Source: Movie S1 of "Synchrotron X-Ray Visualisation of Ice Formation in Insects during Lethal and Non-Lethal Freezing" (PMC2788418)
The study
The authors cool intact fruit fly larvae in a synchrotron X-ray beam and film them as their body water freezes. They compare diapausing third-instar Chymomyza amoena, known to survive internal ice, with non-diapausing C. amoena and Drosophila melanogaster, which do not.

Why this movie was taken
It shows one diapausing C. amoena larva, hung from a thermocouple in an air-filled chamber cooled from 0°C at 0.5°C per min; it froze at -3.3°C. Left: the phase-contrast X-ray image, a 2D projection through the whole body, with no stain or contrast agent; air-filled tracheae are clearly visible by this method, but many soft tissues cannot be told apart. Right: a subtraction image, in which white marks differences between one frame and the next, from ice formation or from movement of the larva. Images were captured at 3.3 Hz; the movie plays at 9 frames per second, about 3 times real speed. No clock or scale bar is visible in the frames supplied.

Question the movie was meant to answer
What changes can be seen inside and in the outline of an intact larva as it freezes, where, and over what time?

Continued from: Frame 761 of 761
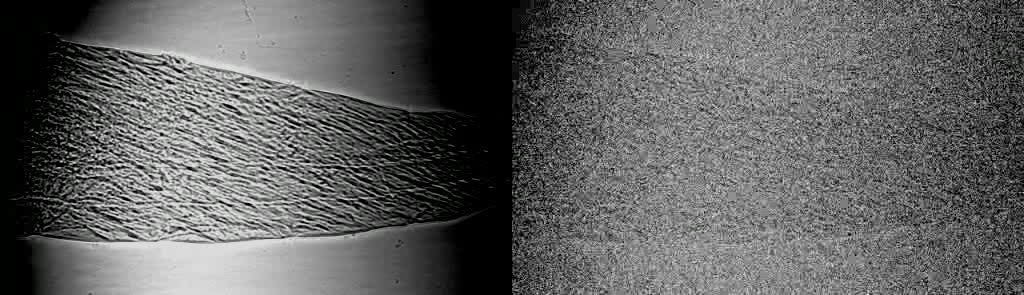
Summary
The larva's tissues share one hemolymph-filled cavity, so ice can spread the length of the body. Over about 230 seconds it did so in three overlapping phases. The first internal ice signal appeared at about 5 seconds, after a slight body shift. A ragged front crossed the wide end and passed the first segment boundary by about 11 seconds, then slowed as the narrow end, having swung aside by about 3% of body width, came to rest.

From about 13 to 80 seconds, ice crept past the tracheal cross-connection and finally filled the strip beside the lower cuticle. The streaks then coarsened in place, mostly by about 115 seconds. Latent heat, lost slowly to the air, and concentrating solutes probably set this pace. The body swelled throughout: about 1% wider by 40 seconds, 1.5% by 75, over 2% by 110 and 3% by 200, then level.

Small abrupt changes ran from about 20 to 185 seconds in bursts separated by lulls, with a few until 199 seconds. They were probably pockets of residual liquid or cells freezing, or crystals slipping. None stood out clearly in the last 30 seconds. Cell state and survival cannot be seen.

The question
The movie answers this well for the visible part. Internally, it clearly shows ice starting at the visible wide end and advancing toward the narrow end: rapidly in frames 17–37, slowly through frames 43–249, then coarsening. Frames 139 and 345 show streaks spreading and masking the tracheae. Isolated changes continue to frame 657, after which the body appears settled.

The outline changes in two ways. In frames 7–49 the body shifts, the narrow end about twice as far as the wide end, and the narrow end then eases most of the way back by about frame 385. Between frames 1 and 761 the body also widens by about 3% along its visible length, without visible rupture. Change in depth or outside the view is unknown. Projection cannot assign ice to hemolymph, gut or cells, the true origin may be off-screen, and the masked tracheae cannot be judged. A single larva offers no comparison with lethal freezing.

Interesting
1. Tissue flashes abruptly long after ice has crossed it, and successive flashes fall beside one another within 2 seconds about four times as often as chance predicts. Neighbouring liquid pockets or cells may trigger each other, or crystals may slip in steps. The events and their clustering are clear, their cause is uncertain. Faster, high-resolution cryomicroscopy of dissected fat body and gut, with membrane dyes and viability tests after thawing, could separate these explanations.

2. The body keeps widening after ice has filled the view and its texture looks nearly settled, so freezing outlasts the visible front. Equal growth in depth would mean about 6% more cross-section, close to the most that freezing all the water could give a larva that is 70% water, as in a related species [PMC8877510]; part of the widening may therefore be a change of shape. In Movie S2, another diapausing larva keeps a steady width until ice appears and then widens by about 2% where it could be measured best. Imaging from two angles, with the thermocouple's heat-release trace, would test this.

3. The strip between the lower trachea and the cuticle freezes late, closing from both sides, and holds the largest compact flash. Organs or the trachea may obstruct ice, or the fluid there may be scarcer or more concentrated. The delay is fairly certain, its cause is not. Rotating the larva, reversing the cooling direction and mapping the anatomy by microtomography could distinguish barriers from heat-flow effects.

